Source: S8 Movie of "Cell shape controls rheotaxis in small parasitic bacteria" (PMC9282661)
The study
The authors put gliding Mycoplasma species, small wall-less parasitic bacteria, in a glass microfluidic chamber connected to a syringe pump, apply controlled flow, and film how cells on the glass behave.

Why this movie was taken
Most of the work is on M. pneumoniae; this movie examines a phylogenetically distant species, M. penetrans (strain GTU-54-6A1). The medium contains 0.5% methylcellulose, added to raise viscosity because these cells did not attach to the glass without it. Single panel, phase contrast, no fluorescent marker; cells appear dark on a grey background. According to the caption, flow at 0.6 mm/s enters from the right side of the image from 10 s; a blue "Flow ON" label is printed during flow. The printed clock runs from 00:00 to 01:17 (read as min:s), 78 frames, so about 1 s per frame. Field 120 µm × 90 µm (about 0.19 µm per pixel). The methods say the heating used for M. pneumoniae was not applied for this species; the exact temperature of this movie is not stated.

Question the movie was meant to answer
Does fluid flow change the movement or orientation of M. penetrans cells on the glass, and if so how?

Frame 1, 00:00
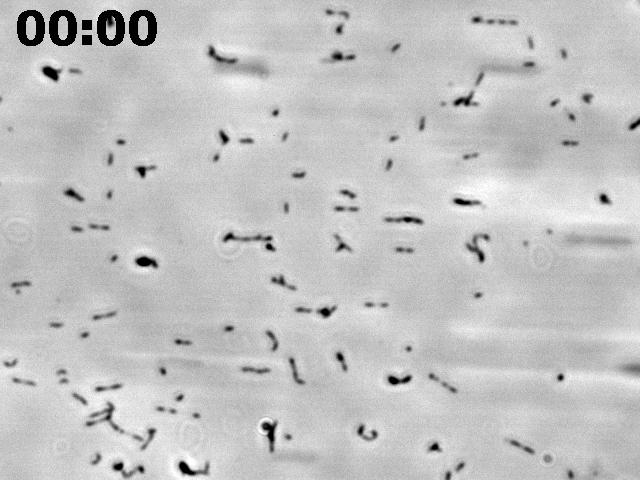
*Mycoplasma penetrans* is a wall-less bacterium associated with the human urogenital tract. Other work describes an elongated cell with a differentiated tip that leads slow, ATP-dependent gliding over surfaces; the species lacks recognisable counterparts of *M. pneumoniae*'s main adhesins. A glider must bind the glass firmly enough to stay on, yet keep releasing and rebinding to advance. Here, methylcellulose supports that attachment, and it also raises the viscous drag that any flow will exert. If a cell is anchored mainly near its tip, drag on the trailing body could swing it like a weathervane, pointing the tip upstream. The experiment tests whether flow steers, pushes, detaches or leaves these cells unaffected.

No flow label is shown yet, so this is the baseline. Many cells are in focus at the glass: short rods about 2–3 µm long, beaded pairs and chains that are probably dividing or unseparated cells, and dense clumps. Their axes are mixed, with some across the future flow direction, but many already lie along it, so later alignment must be judged against this start. Blurred streaks along that same axis are probably unattached material drifting above the glass, hinting at residual flow. Tips are not resolved, and one frame cannot show gliding.

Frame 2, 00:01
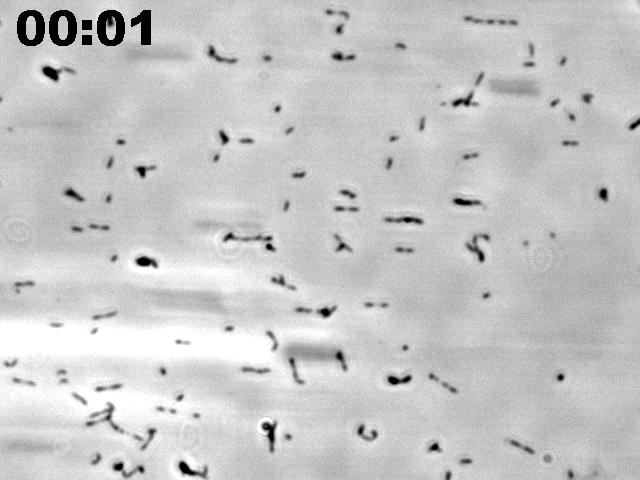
Before flow starts, a minority of cells are already moving across the glass while most neighbours stay put, which is what active gliding with locally different attachment would produce. Two small cells, one above the branched chain and one below the S-shaped cluster, each advance nearly 2 µm toward the future upstream side, about a body length in 1 s, so "slow" in the first note understates these movers. Others shift crosswise in opposite senses, and a short rod near the lower edge turns onto the flow axis without imposed flow. These mixed directions argue against simple drift, though residual flow may still affect loosely held cells.

At the upper edge, a small cell that lay over the end bead of a four-bead chain slides partly off it. All four beads keep their places and spacing, so this is a glider crossing its neighbours rather than the chain stretching. Stationary cells and clumps are probably held by more contacts or by mechanically opposed partners. The streaks and broad bright band are out-of-focus material passing above, not a change in the attached cells.

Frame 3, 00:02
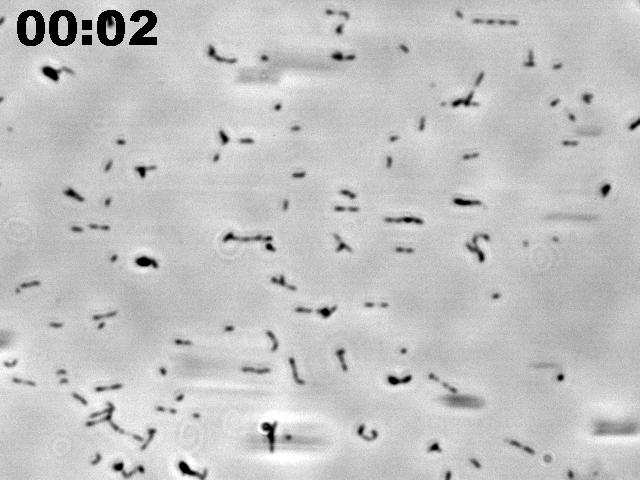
Before flow begins, gliding lets cells cross and leave their neighbours without disturbing them. At the upper edge, the small cell that overlapped the beaded chain has come clear and sits about 3 µm away, while the chain keeps all four beads exactly where they were. Nothing was therefore pulled out of the chain: the cell probably glided over or against its end, and its adhesion to the glass won over any contact with the chain. Elsewhere an upright rod glides into a cell lying along the flow axis and forms an inverted T, so contacts are made as readily as they are lost.

The small cell below the S-shaped cluster advances another 1.7 µm toward the future upstream side, so its movement persists rather than being a single jump. The cell from the chain and a short rod near the inverted-T pair travel the opposite way, again arguing against bulk drift. The lower-edge rod that had turned onto the flow axis has moved on and swung off it, so that alignment was transient. Spontaneous turning must therefore be discounted when judging steering by flow. Most other cells hold position.

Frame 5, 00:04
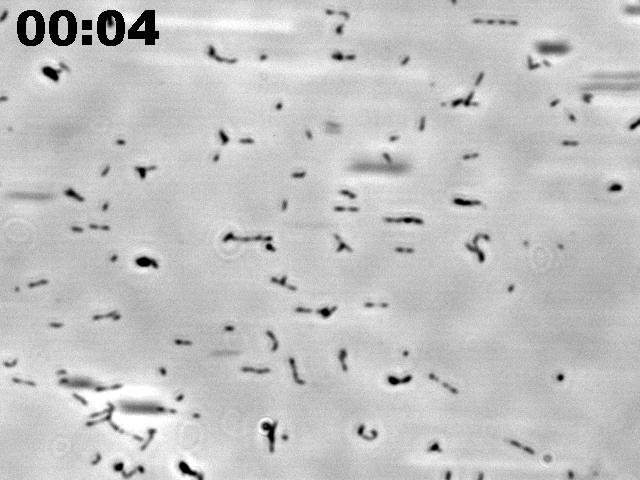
Still without imposed flow, the gliders show that they propel and steer themselves. The small cell below the S-shaped cluster has now kept going for about 4 s, covering another 3 µm in 2 s while veering sideways. A rod that lay along the flow axis advances a similar distance and turns across it, and one near the upper edge swings through a large angle as it travels crosswise. Turning while advancing probably reflects uneven binding and release around the leading end, though medium drift could add to it.

Gliders also pass over attached neighbours. The cell that crossed the four-bead chain is leaving the field, and the chain is unchanged. In the lower left, the small cell first seen above the branched chain reached a short chain by 00:02 and has worked along it to its upstream end. The rod near the inverted-T pair closes on that pair, whose upright member has tilted over, so neighbours may nudge each other.

One dense body on the upstream side also moved about 2 µm and rotated onto the flow axis, so the earlier view that clumps stay put was too general. Most cells remain anchored.

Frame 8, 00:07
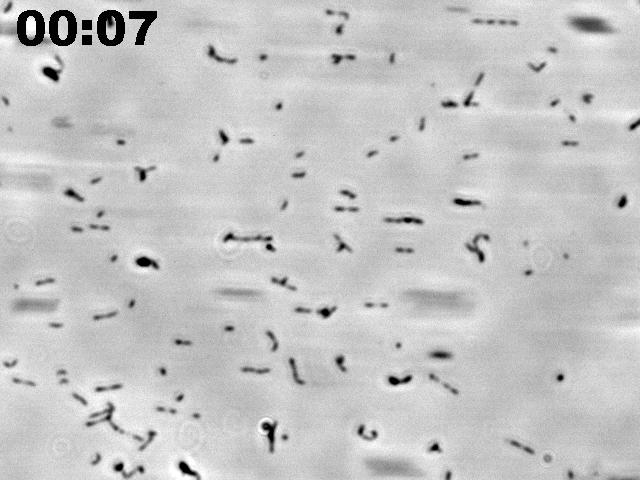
Without imposed flow, the gliders steer along tight curves, their long axes following their direction of travel, as expected if the leading end sets the course and the body trails. The rod near the upper edge covers about 3 µm in 3 s and has nearly closed a loop only about 3 µm across. One rod near the centre is two-thirds of the way round a larger loop, and the upstream dense body rounds a loop of about 4 µm, which is why it swings off the flow axis again. These three turn clockwise as imaged, while another central rod bends the other way. The study's separate flow-free movie of this species also shows mostly clockwise curves, so a built-in turning bias is likely, with some cells departing from it. An asymmetric leading end or uneven grip could produce it, though tips remain unresolved.

The small cell below the S-shaped cluster advances another 4 µm on a straighter diagonal.

In the lower left, the small glider that worked along the short chain comes off its upstream end and moves on, leaving the chain intact: a crossing, not a separation of siblings. Blurred material still streaks overhead, yet most attached cells hold still.

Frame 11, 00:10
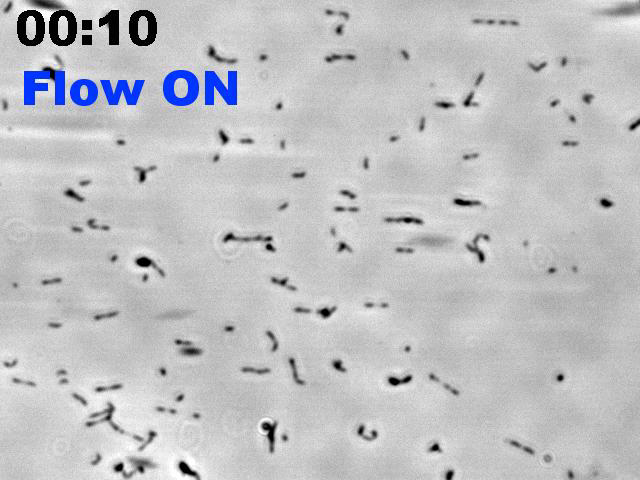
Flow has only just been switched on, and the attached cells have not visibly responded: none is swept off, and gliders still turn and loop. Everything in this interval therefore largely extends the baseline. The small cell below the S-shaped cluster continues about 4 µm toward the upstream side, and the cell that crossed the short chain travels about 5.5 µm across the flow axis toward a dense body. The rod near the upper edge has completed its loop and begun another, and the looping central rod is almost back where it began. The upstream dense body moves about 3 µm downstream, but this is the return leg of its loop and brings it close to its 00:00 position, so flow need not be the cause.

Traction also keeps rearranging neighbours. Beside a short pair on the downstream side, a small cell glides into contact. A cell that had been one arm of the Y-shaped group near the centre since the start now leaves it, the first clear departure of a settled member. The thin extension from the dense body lengthens by over 1 µm while the body stays fixed, probably because a partly attached cell is sliding out of it. Because flow began only now, drag could contribute to these last two changes.

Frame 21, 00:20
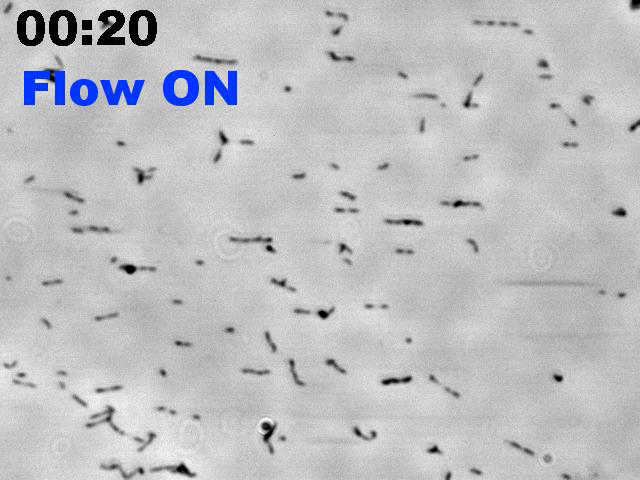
Flow takes hold at about 00:14–00:15, straightening the gliders' paths and turning them upstream while it deforms loosely held assemblies. The looping central rod goes halfway round again, then leaves the circle and runs upstream. The cell that slid out of the extended dense body makes one turn and does the same. The upstream dense body repeats its loop only to the upstream-going side, then fails to curl back. Its turn upstream was thus part of its old cycle; what is new is that the curve opens out. Another small cell emerges beside the extended dense body and travels about 8 µm upstream in 6 s. The two small cells below the former S-cluster advance about 13 and 7 µm, though both were already heading that way. Drag alone would push them all back, so the motor still drives them.

Assemblies yield at the same time. The bent chain at the upper edge straightens along the flow, and clumps at the lower edge unfold. The S-shaped cluster comes apart: its dense part lodges briefly downstream and is gone, leaving one short curved rod. The dense body with the thin extension shifts over 2 µm downstream at 00:18, and its extension swings onto the flow axis upstream of it, as expected of a load hanging from an anchored cell. Several upright rods remain across the flow.

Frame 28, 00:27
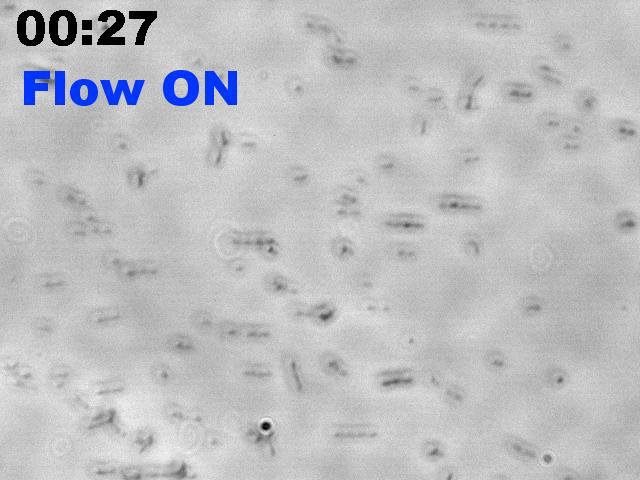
Flow is now acting on two different kinds of cell: it swings or strips off poorly held material, while active gliders keep crawling into it on nearly straight paths. Two small cells downstream of centre advance about 6 and 7 µm upstream in 7 s, steadily near 1 µm/s, so neither drag nor rebounding tethers explains their motion. The central rod that looped before flow now runs straight upstream beside them.

Attachment failures are abrupt. The straightened chain at the upper edge disappears within about a second, leaving one small cell at its downstream end. The dense body hanging downstream of its thin extension is then lost while the extension stays, supporting an upstream anchor with a weaker link to its load. A hooked body in the lower centre unfolds between 00:20 and 00:26 into a chain lying along the flow, whereas the curved remnant of the S-cluster keeps its bend. A nearly upright rod near the centre swings in one step about its upstream end, as a weathervane would. The glass also gains cells: a dense pair lodges upstream of the hooked cell at 00:24.

Alignment remains incomplete: a neighbouring upright rod still stands crosswise, probably held at several points. The general fading is defocus, not cell lysis.

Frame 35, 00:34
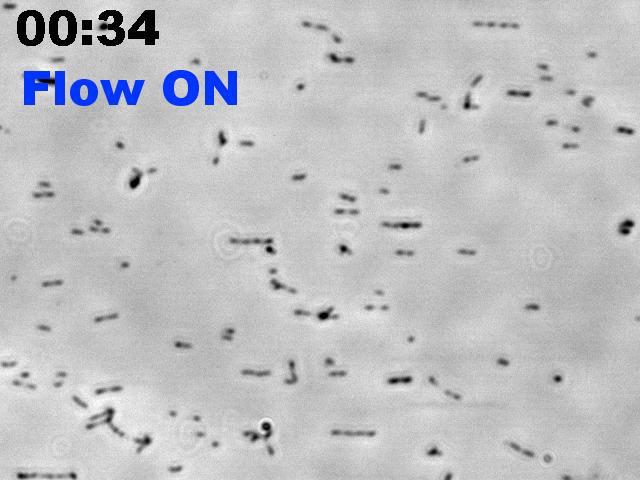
Flow is sorting the population by grip: long or bulky assemblies break away while small gliders advance into it. The long chain right of centre vanishes between 00:27 and 00:28; a streak on its line downstream is probably the chain being carried off. By 00:30 the central rod that had just swung onto the flow and the extension left by the dense body have gone too, yet single cells beside them stay, so attachment differs even between neighbours and aligning does not secure a cell. At the lower edge a long chain slides about 14 µm downstream over 2 s and then holds, so lost grip can be regained. Several small cells keep moving upstream, the fastest by about 6 µm in 7 s, near 0.9 µm/s.

Cells that hold on align abruptly. The curved remnant of the S-cluster straightens along the flow within a second, and the upright rod thought to be held at several points folds its lower end downstream while the upper part stays crosswise, supporting that idea. A rod near the downstream edge shifts about 5 µm downstream and settles parallel to the flow.

Binding also works in reverse: a rod near the upstream edge appears at 00:30, holds for about 3 s and is gone by 00:34, and dense clumps lodge at 00:33 on the Y-shaped body and beside the upstream dense body. Some rods remain crosswise.

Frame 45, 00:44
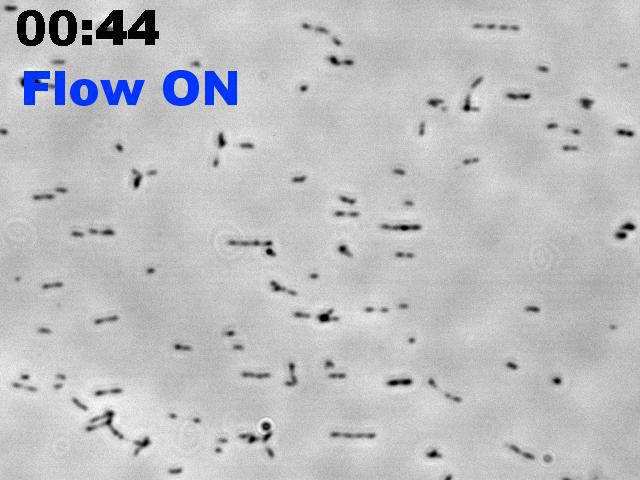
Gliding under flow now has a common heading: nearly every cell that moves while attached advances upstream, unlike the mixed directions before flow. About a dozen small cells travel roughly 1–8 µm in 10 s, the fastest at nearly 0.8 µm/s. Drag alone would carry them the other way, so flow probably sets the heading, perhaps by trailing the body behind an anchored tip, while the motor supplies the thrust. The central rod that once looped at about 1.5 µm/s now runs straight at about 0.6 µm/s, perhaps because drag loads its motor. Allowing for about 0.4 µm of field drift, most gliders still veer slightly to the same side, through a tilted flow or a weak turning bias. On the downstream side one small cell glides onto the upstream bead of a short pair, and another moves along a rod that lies with the flow.

Detachment continues: by 00:36 the long chain in the lower corner and a rod right of centre are gone. The Y-shaped body sheds only the clump that had lodged on it at 00:33 and otherwise keeps its form. Several equally long chains hold, so the earlier sorting by size was too simple; grip matters more. A curved cell sticks for about 2–3 s in the lower left and is lost, whereas one appearing near the upstream edge at 00:41 seems to start gliding upstream. Several upright rods stay crosswise, so alignment is still incomplete.

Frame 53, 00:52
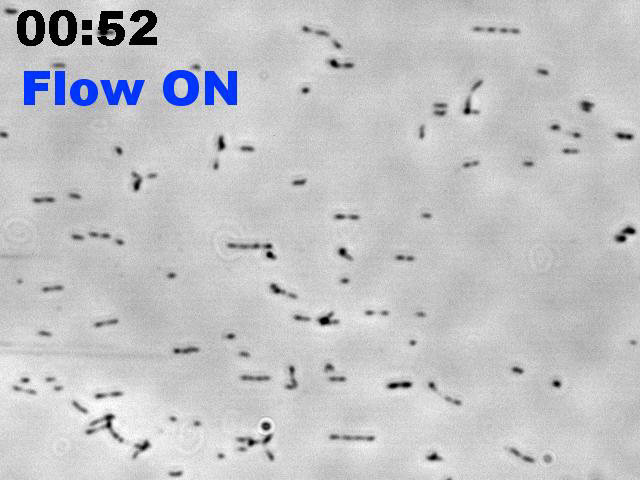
Flow is still removing weakly bound cells while gliders keep heading upstream. Small cells advance about 2–6 µm in 8 s, the fastest at 0.7 µm/s. One small lower-left cell instead shifts about 2 µm downstream over 2 s and then stops, probably a slip under drag, so the heading is dominant, not absolute.

Adhesion fails suddenly. The dense chain right of centre and a short pair nearby detach together by 00:47, leaving downstream streaks, while the pair between their lines stays. Several short cells also go, again pointing to grip rather than size. One small cell appears upstream of them at 00:47 and remains, probably a capture.

On the downstream side, two gliders leave their neighbours behind. One had moved onto the upstream bead of a short pair and now comes off it, leaving both beads in place; the other moves clear of a rod it had travelled beside. Moving cells can thus cross or pass anchored ones and continue upstream. Near the hooked cell, a folded body opens into two parallel rods along the flow, yet several upright rods stay crosswise. The field itself drifts sideways by about 0.6 µm, but several gliders veer more than that.

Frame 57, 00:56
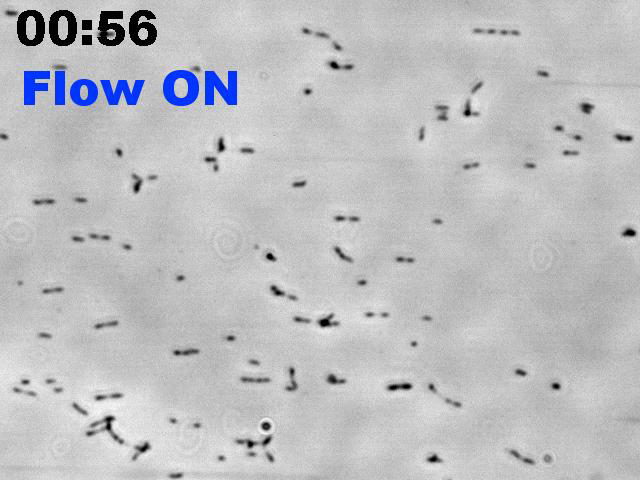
Flow-aligned chains are still losing their grip, so lying along the flow does not guarantee holding on. Two long chains, one left of centre and one near the lower edge, both vanish by 00:53, while the similar chain near the upper edge stays. A faint speck left at the first site may be a remnant. The double body at the upstream edge also loses its downstream part by 00:55.

Small cells keep gliding upstream. The cell just below centre covers about 3.3 µm in 4 s in nearly even steps, and several others advance 1–2 µm, consistent with continuous motor-driven gliding. By contrast, a small cell beside a short pair in the lower centre travels nearly 2 µm crosswise into contact with it, so steering remains incomplete.

Capture continues: a cell lodges at 00:54 beside an upright rod and stays, whereas a dense body nearer the centre is held only momentarily. At 00:56 another central dense body becomes a slender curved rod, by unfolding or shedding a cell. Upright rods still stand crosswise.

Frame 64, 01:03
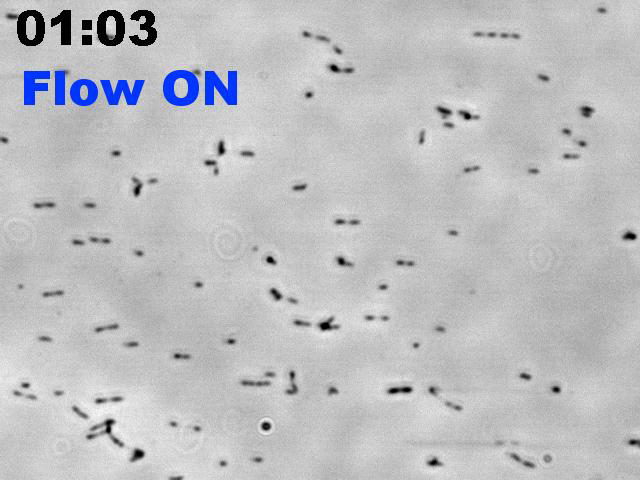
Gliding and flow-driven loss continue together, and attached bodies can fold as well as straighten. The curved rod near the centre, newly slender at 00:56, kinks at 00:58 and is compact again by 01:00, which favours reversible unfolding over shedding in the previous note. The hooked cell's upright arm disappears within a second as the neighbouring parallel rods thicken downstream, so it probably swung onto them.

Grip still fails abruptly. Between 00:58 and 01:00 most of the lower-centre cluster is lost, and a nearby dense body shrinks to one small curved cell. At 01:01 a left-of-centre chain shortens as a cell appears about 11 µm downstream, perhaps released and rebound, though independent capture is possible.

Small gliders advance about 1.5–4 µm upstream in 7 s, so most are slower than in the first half-minute of flow, although one entering at the upper edge covers 4 µm in 4 s. The whole field shifts sideways by about 0.7 µm, but some gliders veer about 1.5 µm beyond that. One small upright cell turns onto the flow axis over several seconds; several larger upright rods still stand crosswise.

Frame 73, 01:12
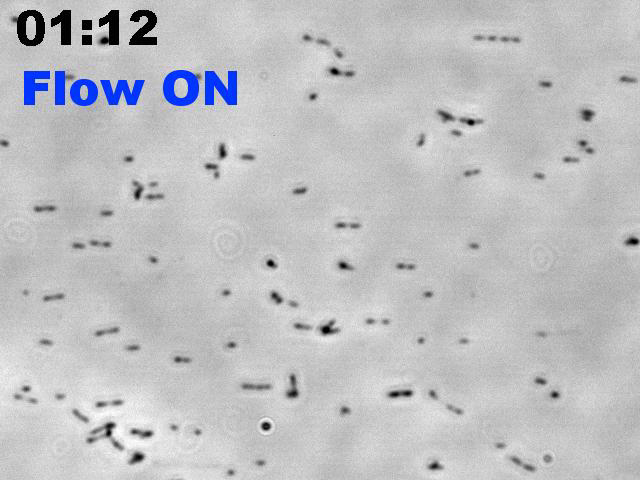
Flow now detaches few cells, probably because weakly bound ones have already gone, while gliding goes on steadily. The large chains and most stationary bodies present at 01:03 remain, and the fastest small glider right of centre advances about 8 µm upstream in 9 s. Others cover 2–5 µm.

This shared heading drives encounters. In the lower centre, a small cell glides past the upstream end of a short chain, reaches a J-shaped body by 01:09 and merges with its foot by 01:12, perhaps tucking beneath it or staying stuck. Near the upstream side, two cells close on slower neighbours.

Capture still replenishes the surface: a double body lodges beside the lower-left clump at 01:04, and a pair beside the Y-shaped group at 01:10. Another cell near the upper edge holds only briefly, slipping about 11 µm downstream in a second before leaving.

After allowing for field drift, several gliders still veer 2–3 µm to the usual side, but one small cell shifts oppositely, so a tilted flow cannot explain all steering. Several upright rods remain crosswise.

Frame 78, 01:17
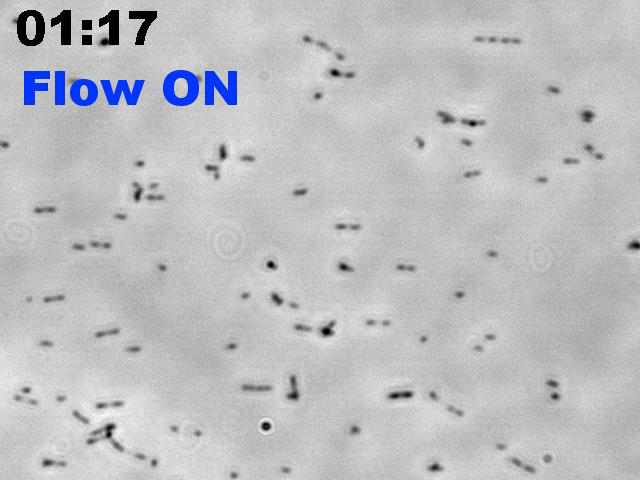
Loss, capture and gliding all continue to the end, so last note's idea that most weakly bound cells had already gone was premature. A pair near the upstream edge leaves by 01:13, and another, lower-left, by 01:14, with a streak on its line downstream. The double body captured at 01:04 also breaks free, apparently striking the branched clump on its way: recent captures probably have few contacts. By 01:15 a dense neighbour has gone too, while a similar body lodges about 16 µm downstream, probably rebinding.

A cell streaking downstream right of centre is probably the one that holds about 10 µm farther on from 01:13. Small gliders still advance upstream, the fastest about 6 µm in 5 s, near 1.2 µm/s, though one goes mostly sideways.

Overall, the movie shows flow turning looping, mixed-heading gliders into nearly straight upstream runners. Anchored-tip steering plus motor thrust would explain this, but unresolved tips leave it inferred. Orientation changed less: some crosswise rods swung onto the flow axis, while a few still stand across it at the end.

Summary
*M. penetrans* glides by gripping the glass while repeatedly releasing and rebinding. Before flow (00:00–00:10), a minority of cells moved at about 1–2 µm/s on mixed headings, several in tight loops about 3–4 µm across, mostly clockwise as imaged. Some crossed anchored neighbours and left them in place (00:01–00:06). Most cells stayed put, presumably held more firmly or by opposed partners.

Flow then worked on attachment and direction together. At about 00:14–00:16 the loops opened out and the same cells ran nearly straight upstream. Drag straightened bent chains, swung loosely held bodies and broke up the S-shaped cluster. Chains and single cells were lost abruptly, often within a second, up to 01:17, while others of similar length held, so grip mattered more than size. Passing cells were also captured, some only briefly. Attached gliders meanwhile advanced upstream, commonly at 0.3–1 µm/s. Drag cannot push cells upstream, so their motor must supply the thrust. An anchored tip with a trailing body would explain the heading, but tips were not resolved.

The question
Yes for movement, more weakly for orientation. At 00:00–00:10, 7 of 18 tracked movers displaced mainly upstream, 3 downstream and 8 crosswise; at 00:34–00:44 all 13 went upstream, with only occasional sideways or downstream exceptions later. The study's separate flow-free movie of this species shows no preferred heading and mostly clockwise curved paths, at similar baseline speed, which supports flow as the cause. Several cells were followed through the change, so selective loss of wrongly headed cells cannot account for it alone. Among elongated bodies, about 69% already lay within 30° of the flow axis at 00:00 and about 82% at 01:17; those standing more than 60° off fell from 10 of 61 to 4 of 39. Selective detachment could contribute to that. The short baseline, possible residual flow, and lack of a flow-off period or non-gliding control limit the claim.

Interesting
1. Flow seems to override a built-in turning bias. A central rod looped at about 1.5 µm/s, then ran straight at about 0.6–1 µm/s from 00:16. Sure of the change in path; less sure why speed fell, since some gliders were faster again by 01:12–01:17. In *M. mobile*, bonds detach less easily when the cell is pulled backward than forward [PMC4937208]; a similar asymmetry would help a cell facing upstream hold on, but this movie does not test it. Test: step flow up, down and off while tracking curvature and speed.

2. Cells may exchange between glass and stream. A double body captured at 01:04 was lost by 01:14, and others seemed to rebind 10–16 µm downstream. Capture is likely; the identity of rebound cells is uncertain at 1 s per frame. Such hopping could aid dispersal. Test: faster imaging, measuring bound lifetimes across shear and methylcellulose concentrations.

3. Persistent crosswise rods may have several anchors or opposed tips. One folded at its lower end while its upper part stayed upright (00:27–00:34), and a hook kept its upright arm until 00:57. Moderately sure. Test: label tip proteins and map contacts by TIRF or interference reflection while stepping flow.

